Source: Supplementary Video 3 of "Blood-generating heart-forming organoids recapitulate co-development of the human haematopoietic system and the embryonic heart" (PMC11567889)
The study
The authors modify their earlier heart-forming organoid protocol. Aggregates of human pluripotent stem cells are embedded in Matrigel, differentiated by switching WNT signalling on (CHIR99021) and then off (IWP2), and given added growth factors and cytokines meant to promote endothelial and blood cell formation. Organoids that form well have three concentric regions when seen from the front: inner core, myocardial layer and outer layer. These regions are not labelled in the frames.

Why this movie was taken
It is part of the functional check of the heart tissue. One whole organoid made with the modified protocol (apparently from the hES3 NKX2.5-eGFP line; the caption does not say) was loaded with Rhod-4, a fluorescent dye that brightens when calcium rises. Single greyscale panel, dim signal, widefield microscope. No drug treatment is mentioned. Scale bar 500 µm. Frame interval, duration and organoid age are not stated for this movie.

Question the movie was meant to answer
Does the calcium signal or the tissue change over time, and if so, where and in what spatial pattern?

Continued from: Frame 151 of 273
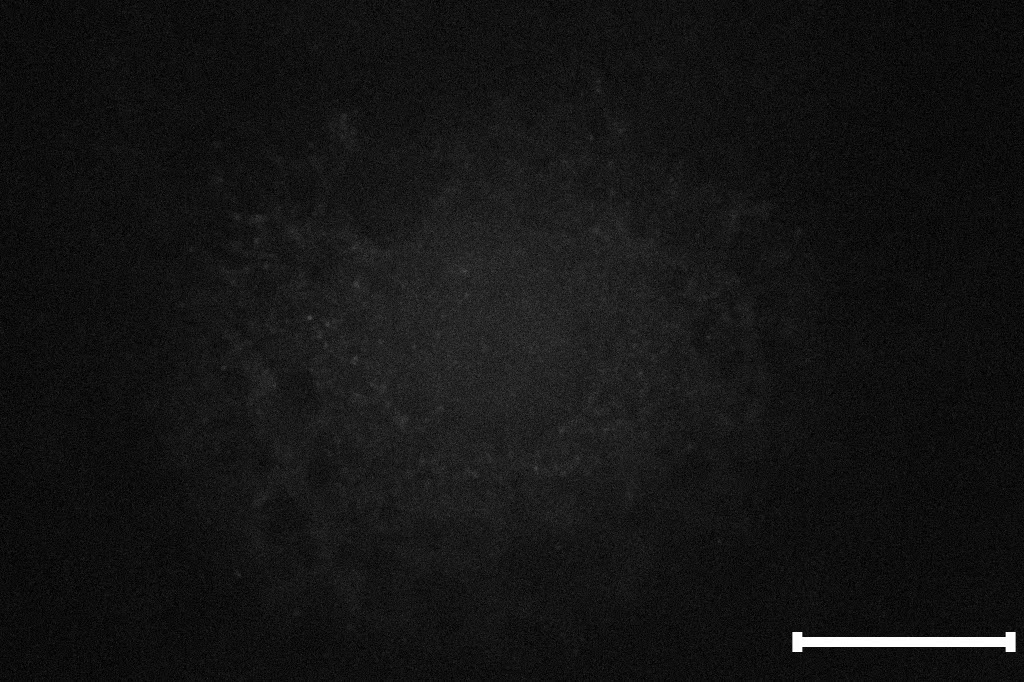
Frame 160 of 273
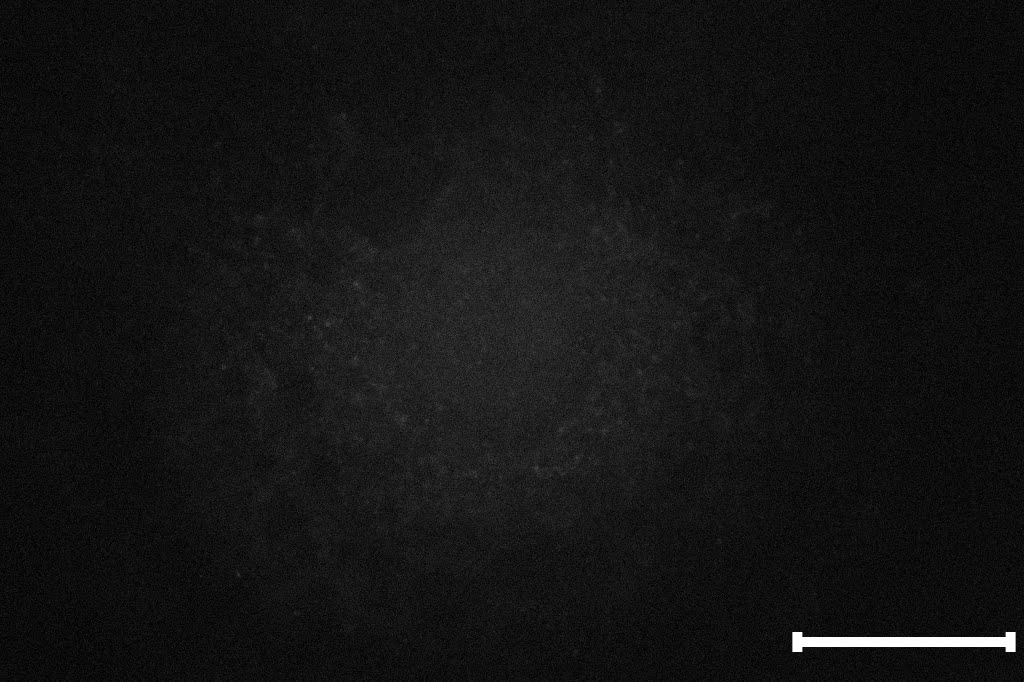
The organoid is in diastole after its sixth calcium wave. The only change is the last of the clearance: the Rhod-4 signal left in the far walls and the projecting clump sinks further over the first several frames, and by frame 160 the gap outlines there are barely visible. This slow tail fits SERCA and the exchanger working at low cytosolic calcium. The late-activated speck beside the core, almost at its resting level by frame 151, loses the little it had left, so that cell is activated later than its neighbours but clears its calcium sooner.

Neither the leading rim nor any other region starts a new rise, so there is no sign of an extra beat or a second pacemaking site. With the last onset near frame 140, the silence is expected if the roughly 29-frame cycle holds; the pacemaking cells are probably drifting toward threshold unseen. The meshwork keeps its relaxed position throughout, so the remaining calcium is too low to hold visible tension.

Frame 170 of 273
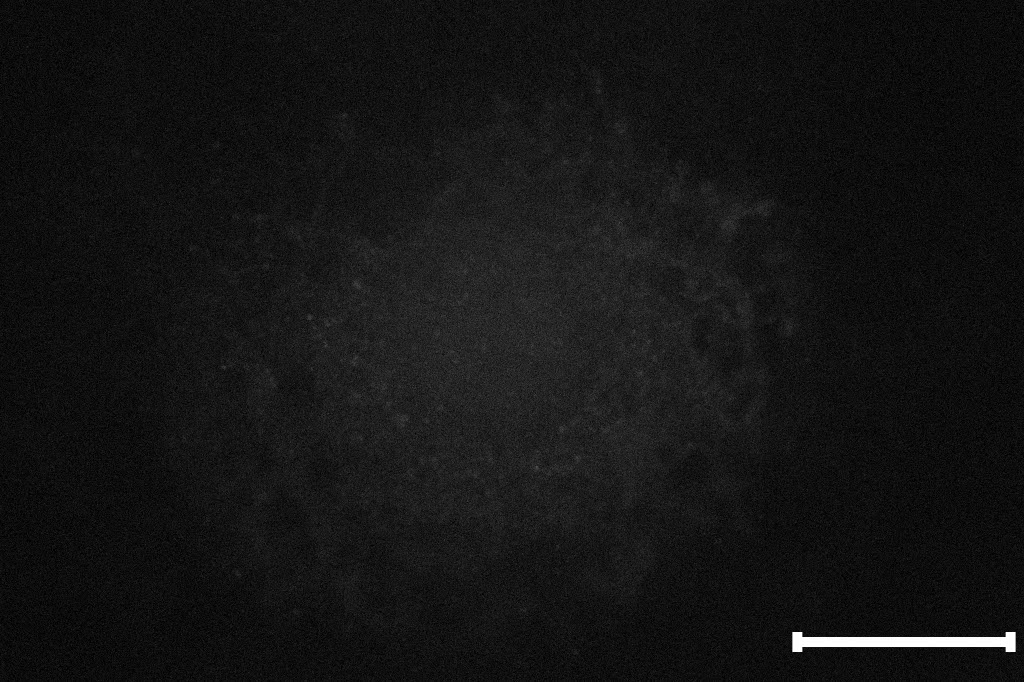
The organoid finished its diastole and is launching a seventh spontaneous calcium wave from the same leading rim. Rhod-4 stays near its resting level through about frame 168. By frame 170 the rim's walls stand out around their gaps, and weaker signal already follows the periphery on both flanks and faintly outlines gaps on the far side. That jump within about two frames, after a long quiet phase, fits regenerative channel-gated calcium release spreading through coupled cardiomyocytes, leaving the rim in both directions.

This onset comes about 30 frames after the sixth, so the longer cycle has held for another beat. That supports a settled slower pacemaker rate over progressive slowing. The stretch of rim that carries the outer projection is again the first to rise, ahead of the rim on either side by a fraction of a frame. So small a lead is weak evidence in one beat, but it repeats the order at frame 139 and supports a pacemaking site near the projection. The rim has begun to move toward the core.

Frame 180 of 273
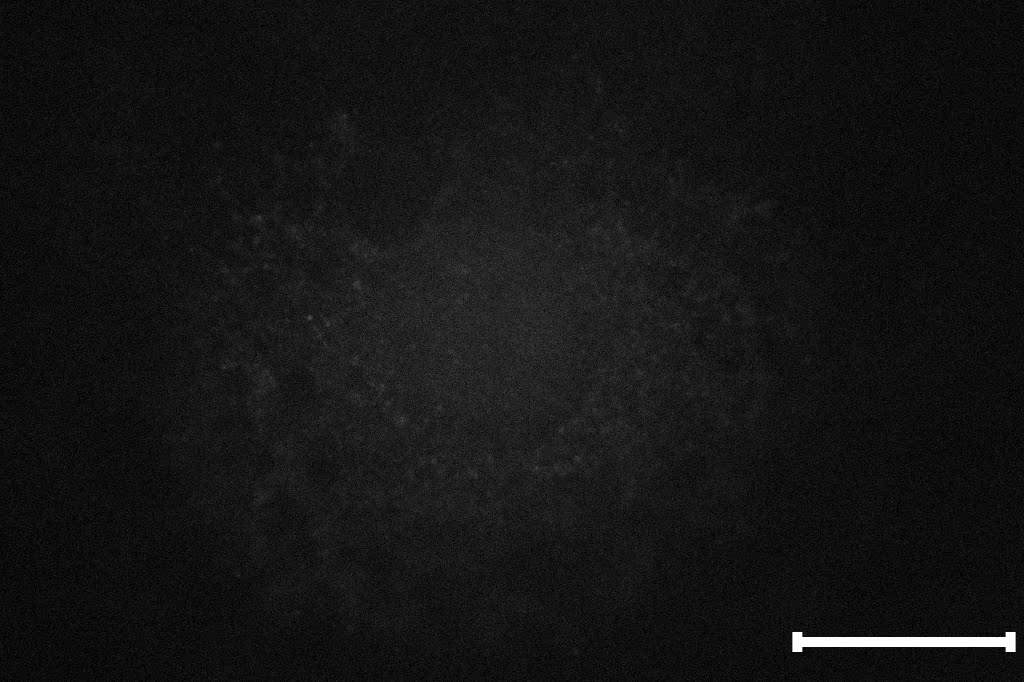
The organoid carried its seventh calcium wave from the leading rim into the far meshwork and is now well into clearance. By frame 172 the far walls and the projecting clump had risen sharply while the rim was still lit. The far side stood out most around frame 173, and the rim was visibly fading by frame 175. This is the same short lag as in earlier beats, so conduction through the coupled cardiomyocytes looks unchanged at the slower pacing rate. By frame 180 only faint signal outlines the far gaps, as SERCA and the exchanger probably restore diastolic calcium.

The speck beside the core is again late and brief: it had barely risen at frame 172, when nearby walls were already bright, was bright from frame 173 to 175, and had fallen almost to background by frame 180, while those walls kept a residue. Weak coupling could delay that cell, though this is a guess. The tissue contracted by 2 to 3 µm toward the core, the rim at frame 172 and the far side about two frames later, so the mechanical wave follows the calcium wave. The core haze rose only slightly.

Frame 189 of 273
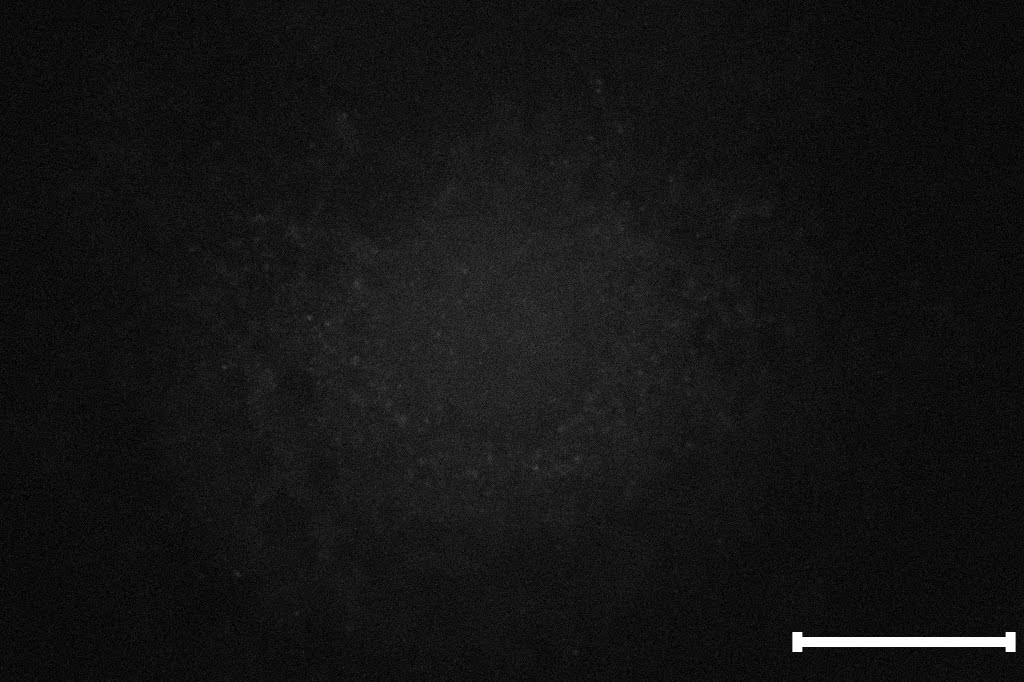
The organoid is in diastole after its seventh calcium wave, and the only change is the end of clearance. The faint Rhod-4 signal left in the far walls and the clump beside them sinks gradually. Most of this loss comes by about frame 186, and by frame 189 the walls around the far gaps barely stand out. This slow tail, strongest in the tissue activated last, again fits SERCA and the sodium-calcium exchanger removing calcium more slowly as it nears its diastolic level. It resembles the tail after the sixth beat, so clearance shows no obvious slowing.

Neither the leading rim nor any other region starts a new rise. With the last onset near frame 170, a cycle of about 29 to 30 frames would put the next near frame 200, so silence here is expected and argues against an extra beat. The meshwork holds its relaxed position, as expected with calcium this low.

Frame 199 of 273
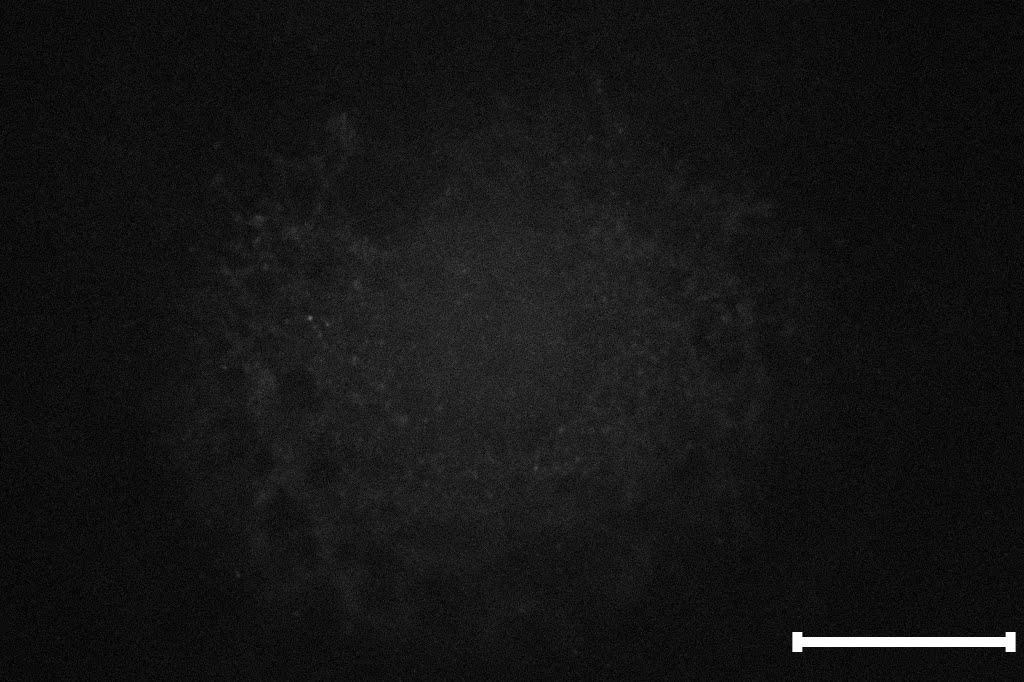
The organoid fired its eighth calcium wave earlier than I predicted. Rhod-4 was still low at frame 189, but by frame 191 the usual leading rim was rising, about 22 frames after the seventh onset and the shortest cycle so far. That corrects my view of a settled slower rate: the rhythm varies in both directions. The unchanged starting rim makes early discharge of the same pacemaking site more likely than a beat from elsewhere, though a nearby second site cannot be excluded.

The shorter rest did not block spread. The rim strengthened by frame 192, and by frame 194 the far walls and projecting clump were clearly lit, so those cardiomyocytes had probably recovered excitability despite clearing calcium only shortly before. The transient and the roughly 3 µm inward pull of the rim, greatest at frame 194, were as large as in earlier beats, so the sarcoplasmic reticulum had probably refilled enough for a full release. The rim faded first, through frames 196 and 197, and the far side was dimming by frame 199, as SERCA and the exchanger probably took over. The late speck again stayed bright as nearby walls dimmed. The core haze rose only slightly.

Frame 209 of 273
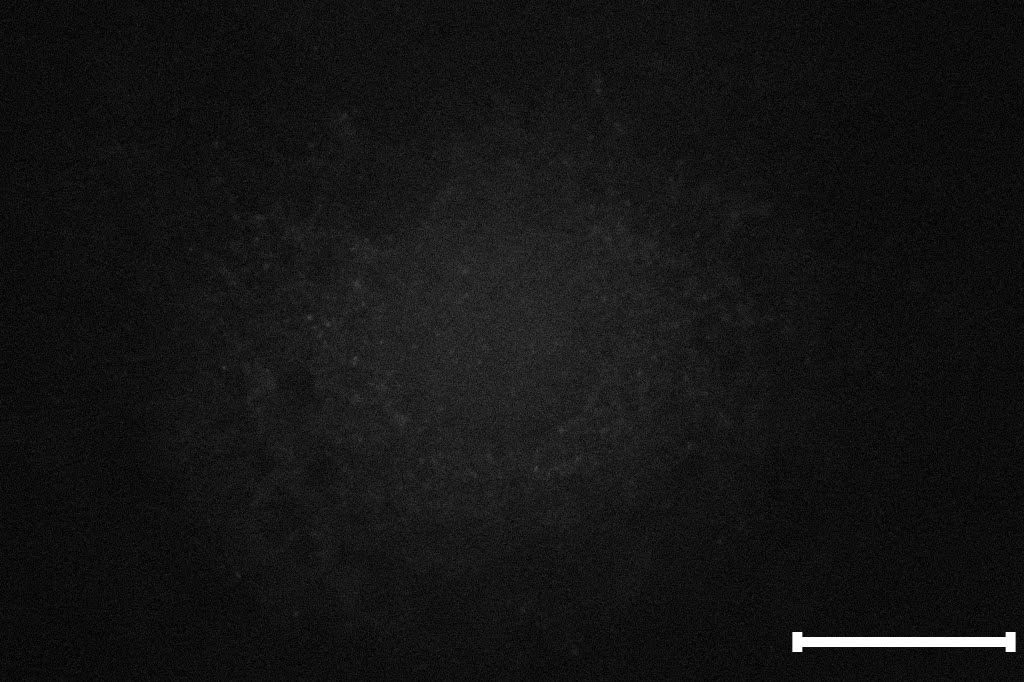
The organoid is in diastole after its early eighth beat, finishing calcium clearance without starting a ninth. Rhod-4 in the far walls and the projecting clump falls most by about frame 204, then only slightly through frame 209, when the walls barely outline their gaps. The tail again lies mainly in the tissue activated last, and it ends about as long after onset as in the sixth and seventh beats. The shorter rest before this beat therefore left no visible delay in removal, probably by SERCA and the sodium-calcium exchanger.

The late speck beside the core drops sharply by about frame 202, then stays faintly visible, so that cell has cleared most of its transient and the remainder may be its resting signal.

The leading rim stays quiet 18 frames after the last onset. That is still shorter than any cycle so far, so it cannot yet show whether the early beat was isolated or the start of faster pacing. The meshwork has settled back outward to its relaxed position and shows no further movement of note.

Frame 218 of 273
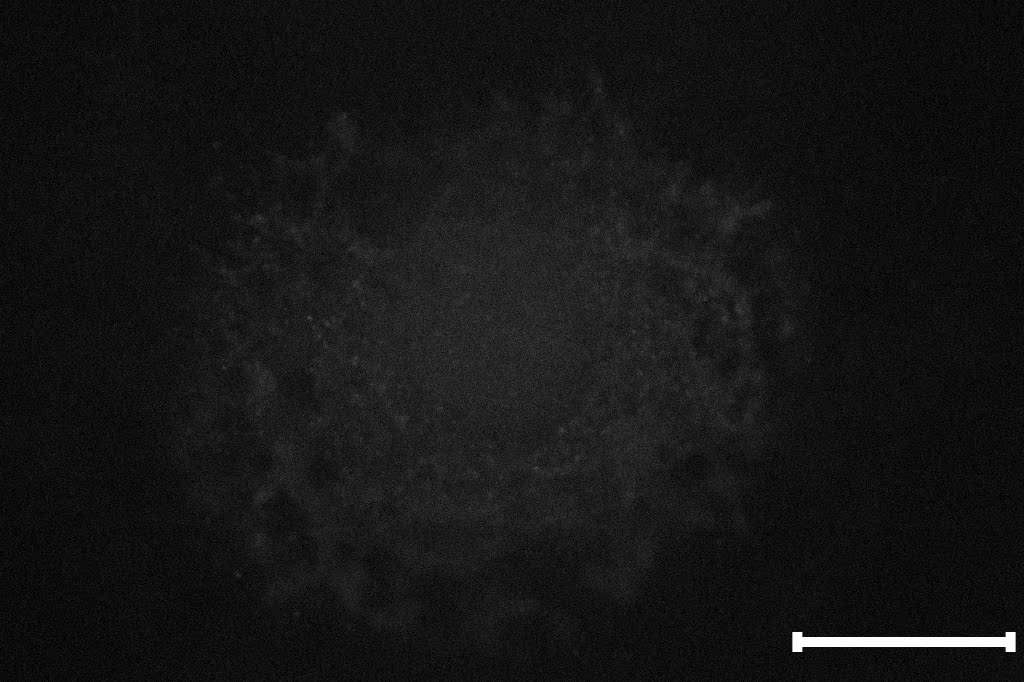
The organoid has fired its ninth calcium wave from the usual leading rim. Rhod-4 stayed at its diastolic level through frame 214, edged up in the rim at frame 215, and by frame 217 the rim's walls lit around their gaps, together with a long stretch of periphery on one flank. By frame 218 the rim is brighter, and the far walls and projecting clump have begun to rise. Part of the far side thus follows the rim within a frame or two, the usual order for depolarisation passing through coupled cardiomyocytes. The far side fills from the lit flank toward the clump, which lies beyond a large dark gap on the other flank. Conduction around the core is therefore not symmetrical, probably because that gap interrupts one path.

This onset comes about 25 frames after the eighth, longer than the preceding 22 but shorter than the 29 to 30 before that. The early beat therefore did not begin progressive acceleration. The pacemaking site probably fires at a variable rate, now close to its initial one. The rim is already pulling toward the core, just behind its calcium rise.

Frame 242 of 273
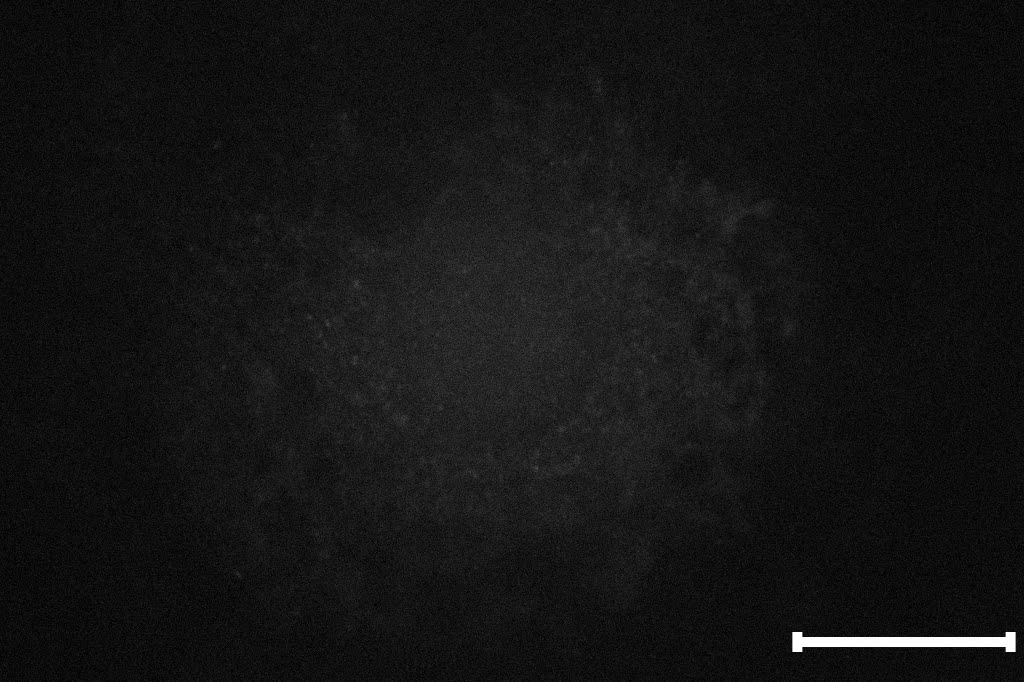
The organoid completed its ninth calcium wave, rested, and is now starting a tenth from the usual leading rim. By frame 222 Rhod-4 stood out most in the far walls and projecting clump while the rim was already fading, so the far cardiomyocytes again peaked last. The late speck beside the core, inconspicuous at frame 218, flared at frame 222 and had largely faded by frame 226, when far walls were still raised; this again points to late, brief activation of that cell. The rim was pulled furthest toward the core at frame 219 and the far side about two frames later, then both relaxed. The far walls were nearly dim by frame 230, probably through SERCA and exchanger clearance, and the tissue stayed quiet through frame 238.

At frame 242 the walls around the rim's gaps are lit again, with weaker signal along the adjoining periphery, while the far side remains near diastole. This onset follows the ninth by about 25 frames, so the pacemaking site has probably stayed near its initial rate after the slower middle beats.

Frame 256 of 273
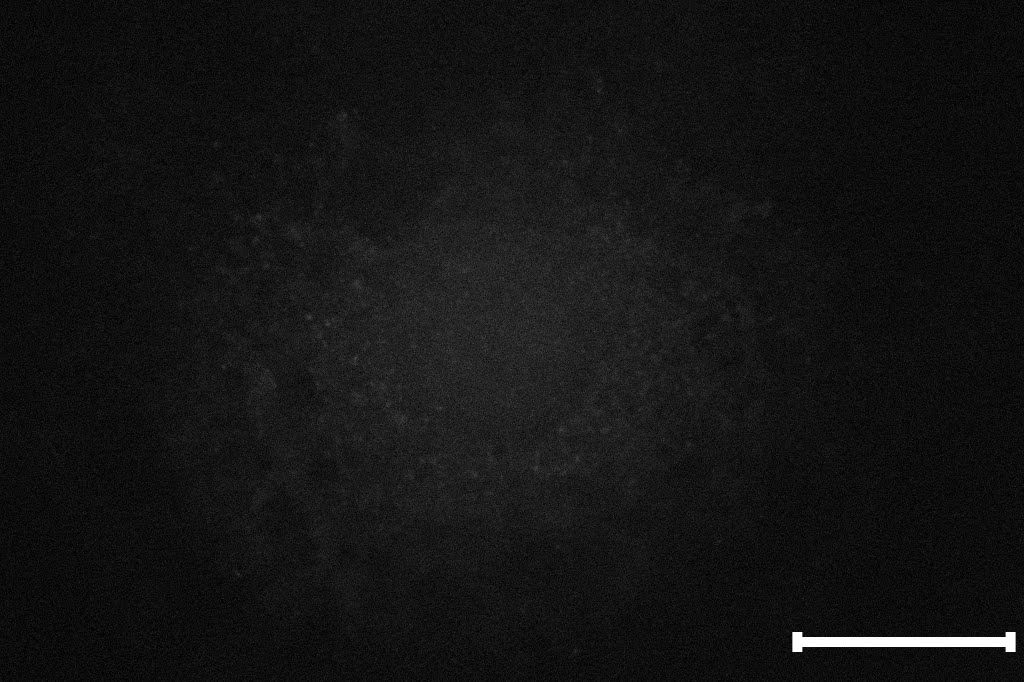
The organoid carried its tenth calcium wave around the core and has nearly returned to diastole. The leading rim was strongest at about frame 244, when Rhod-4 had already risen along the flanking periphery and in the far walls, so depolarisation had probably passed through most of the coupled cardiomyocytes within a few frames. By frame 247 the rim was fading while the far walls and projecting clump stood out most. The far side then dimmed through frames 249 to 254, leaving only faint gap outlines at frame 256, as SERCA and the exchanger probably finish clearance.

The late speck beside the core was weak at frame 244, flared at frame 247 and had largely faded by frame 251, while nearby walls kept some signal. Its late, brief response is thus still present in this beat.

The route and lag match earlier beats, so variable pacing still leaves conduction intact. The tissue contracted with the wave, furthest at frame 245 on the rim and 246 on the far side, and has relaxed. No eleventh rise has begun, but only about 15 frames have passed since onset, shorter than any cycle so far. The core haze rose only slightly with the beat.

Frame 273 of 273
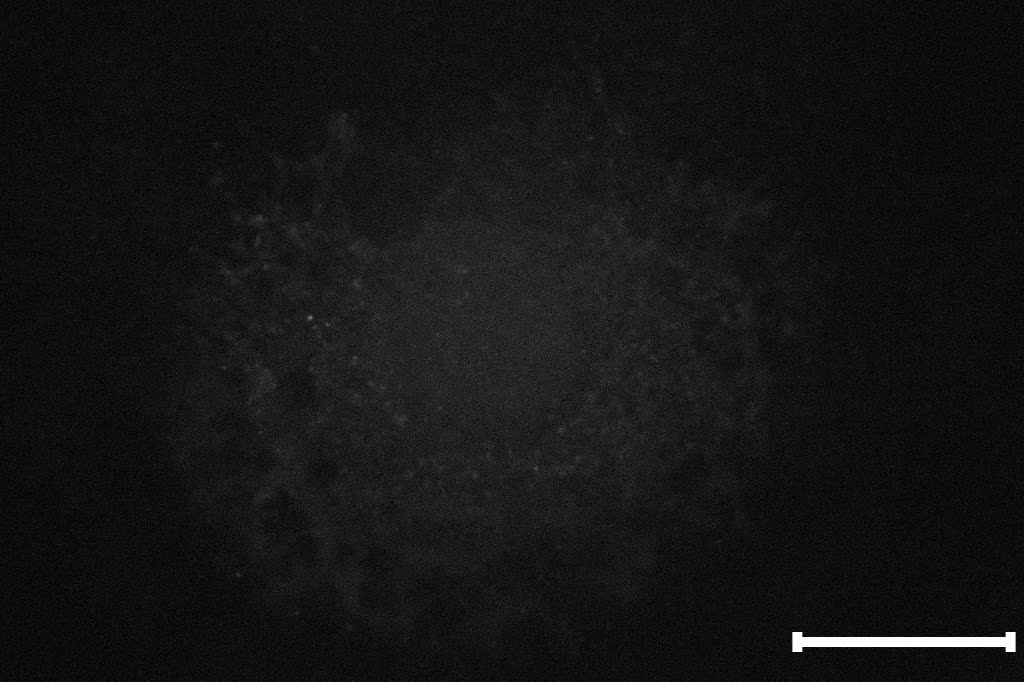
The organoid fired an eleventh spontaneous calcium wave along its usual route and is now clearing it. Rhod-4 stayed low through frame 262 and was beginning to rise in the leading rim at frame 265. By frame 267 the rim and much of the adjoining periphery were lit, while much of the far meshwork was still dim. The far walls and projecting clump stood out by frame 270; at frame 273 both sides are fading, with more signal left on the far side, as SERCA and the exchanger probably restore low calcium.

The late speck beside the core flared by frame 270 and remains conspicuous now.

This onset follows the tenth by about 24 frames. Across the movie, cycles ranged from roughly 22 to 30 frames without a sustained trend, yet the route held, favouring one dominant, variably firing pacemaking site driving coupled cardiomyocytes. This beat, like the others, pulled the rim about 3 µm toward the core, with the far side following a frame or so later. The core brightened by only a few percent, which light from active tissue out of focus could explain.

